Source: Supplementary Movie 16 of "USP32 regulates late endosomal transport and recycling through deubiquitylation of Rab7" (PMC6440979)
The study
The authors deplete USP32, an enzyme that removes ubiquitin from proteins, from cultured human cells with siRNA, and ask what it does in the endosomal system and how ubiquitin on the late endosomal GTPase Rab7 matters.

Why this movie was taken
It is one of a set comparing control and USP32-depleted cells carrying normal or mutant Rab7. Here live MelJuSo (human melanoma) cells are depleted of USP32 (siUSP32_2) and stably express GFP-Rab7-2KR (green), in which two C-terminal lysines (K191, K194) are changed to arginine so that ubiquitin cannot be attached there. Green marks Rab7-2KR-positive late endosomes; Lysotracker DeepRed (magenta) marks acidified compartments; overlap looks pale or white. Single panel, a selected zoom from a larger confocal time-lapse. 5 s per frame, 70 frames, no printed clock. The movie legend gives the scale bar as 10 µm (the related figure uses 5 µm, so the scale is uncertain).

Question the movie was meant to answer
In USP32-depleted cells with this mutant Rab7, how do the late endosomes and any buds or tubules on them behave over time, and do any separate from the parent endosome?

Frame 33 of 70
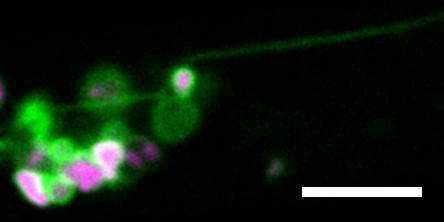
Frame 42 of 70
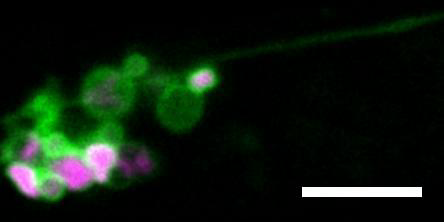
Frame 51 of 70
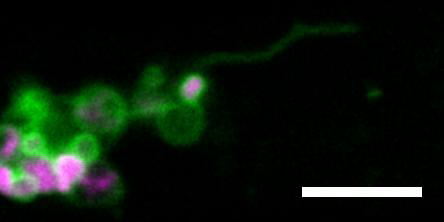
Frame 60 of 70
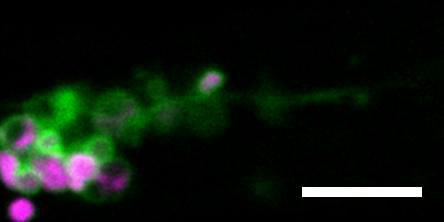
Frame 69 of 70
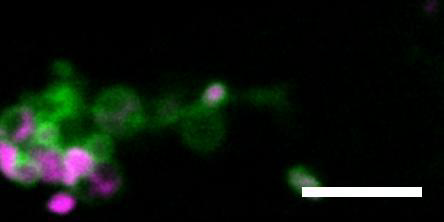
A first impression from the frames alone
The endosome cluster pulls apart along the tubule axis as the long tubule slackens, and stays apart after the tubule is lost. Seen: by eye, the separation along the tubule axis between the bright acidified endosome and the Lysotracker-poor vesicle is about half a scale-bar length at frames 22-33, about 0.65 at frame 42, 0.9 at frame 48, and just over one bar by frame 54. It stays there to frame 70. The fastest opening (about frames 42-54) overlaps the side branch, slackening and retraction of the outward tubule, and no recoil follows. Inference: if outward tubule tension held the upper pair away from the cluster, losing the tubule should let the gap close. Instead the cluster may be split by transport of its two halves along different tracks, or a tether between them may have let go and relaxed the tubule too. The notes treat this only as drift.

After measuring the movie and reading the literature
Endosome cluster swings open; no split seen
In one clump of swollen late endosomes in one cell, the lower part turns about 25-35 degrees so that two members end up farther apart, while green signal still fills the space between them, and this starts about a minute before the long outward tubule visibly retracts.

What cannot be settled comes first: one cluster in one cell, in one optical plane, without labelled microtubules. No motor, membrane continuity or tubule tension was tested, and the only comparable movie (0 of 1) does not repeat the opening.

These cells lack USP32 and carry a Rab7 that cannot be ubiquitylated at two lysines; they hold swollen late endosomes with tubules that do not separate. The first reader saw a cluster come apart as its long tubule slackened.

The widening is real. From the bright acidified endosome (A) to the small one at the tubule base (S) the distance rises from 0.89 to 1.34 scale bars, and from A to the Lysotracker-poor vesicle (V) from 0.64 to 1.20. Noise is about 2 px against 52 px.

The timing needs correcting. A-S opens from frame 37 with no acceleration when the tubule gives way. The tubule is straight and leaves the field until its tip returns at frame 49: about 60 s later. A one-frame re-extension (53) leaves the gap almost unchanged. Tension changes beyond the field edge remain possible.

So does the geometry. A large vesicle (L) lies between the groups. A-L stays near 66 px; L-S lengthens once, at frames 37-39. Then the angle at L opens from 93 to about 147 degrees, while the lower cluster's red texture turns clockwise, by 26 degrees at frame 56 and 36 at frame 70. Allowing that turn lifts correlation from 0.78-0.85 to 0.96-0.99 late in the movie. Green signal fills the L-V space in 16 of 16 frames. I see unfolding and no split.

Against this: the right-hand vesicle's distance from A shrinks from 44 to 28 px, so the lower cluster is not wholly rigid and may tilt; an earlier turn (frames 23-33) came with no A-S opening; and A-S falls from 163 to 150 px after frame 57, so 'no recoil' is too strong.

The reader's negative point, that losing the tubule does not let the gap close, mostly stands. Tether release that also relaxes the tubule is poorly supported. In Movie 14 the gap narrows before retraction and widens around regrowth; Movies 13 and 15 have no comparable cluster.

Fig. 8b shows this cell without remarking on cluster shape; Fig. 6 and Supplementary Fig. 9 address other things. Opposing motor forces on tubules and motor tension in fission are known. What is left is one hinge-like rearrangement of a clump of endosomes: ordinary, and mainly a caution against tying cluster opening to tubule loss.

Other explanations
1. Depth tilt or rolling makes much of the gap (about 15%). For: A-M shortening (44 to 28 px), V contrast falls after f53, no z data. Against: A-L keeps its length; an in-plane turn alone restores red texture to 0.96-0.99.
2. A tether lets go and this slackens the tubule (about 10%). For: abrupt S-L lengthening at f37-39. Against: the tubule stays straight for about 10 more frames (50 s) and no break in the L-V signal appears; the hidden tip leaves room.
3. The two halves are carried along different tracks, a true split (about 10%, overlaps with unfolding). For: relative motion is real. Against: L stays near-fixed from both sides after f41.
4. Outward tubule tension holds the pair away from the cluster. Disfavoured: A-S rises while the tubule shortens and is 152, 148, 153 px across re-extension at f53; a kinked-tubule phase at f18-20 gives 0.80-0.90 bar with no lasting opening. For a weak version: partial reclosing after f57, and Movie 14, where a long tubule goes weakly with a wider gap.
5. Drift or tracking error: excluded as main cause by pairwise distances and overlays.

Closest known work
Nearest opened: PMC6440979 (source): same cell, unresolved tubules; left over is only the hinge-like turn in this one cluster and its timing before retraction. PMC4021352 (opened, passages): motors proposed to give longitudinal tension that aids fission; same force idea, but ER-to-Golgi carriers. PMC11188082 (opened, passages): lysosomal tubules extend via JIP4 and retract via RILPL1/dynactin, which also clusters lysosomes; LRRK2 and damaged lysosomes, no within-cluster turn in the passages read. PMC7156633 (opened, passages): kinesin-1 and microtubules needed for scission of early endosome tubules in dendritic cells. Not opened, abstract openings only: PMC8186482 (late endocytic organelles held by filamentous tethers, EM), PMC11304332 (rotation of endosomes during transport), PMC4930482 (perinuclear cloud tethering).

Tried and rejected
First template tracks slipped off S and V. Automatic M tracking collapsed onto A; M was re-measured at nine frames from hand seeds and is rough. The other red landmark (P) gave an angle that turned the opposite way (187 to 140 deg at f54, then 165 at f66, where decreasing means clockwise, so clockwise to f54 and partly back) and is too close to A to trust. V fits at f54 and f57-58, L fits before about f27 and the first bridge profile were set aside; the bridge was redone near the axis, though blur from neighbours could still fill it. Arc/chord at f22-35 and f46-48 is unreliable. Frame 53 looked out of order, but a drifting speck moves steadily through f51-55. Tubule length at f53 and f63 may include a second tubule. Lag correlations in Movie 14 are descriptive. The Movie 12 match failed first on a script error and then found no convincing match.

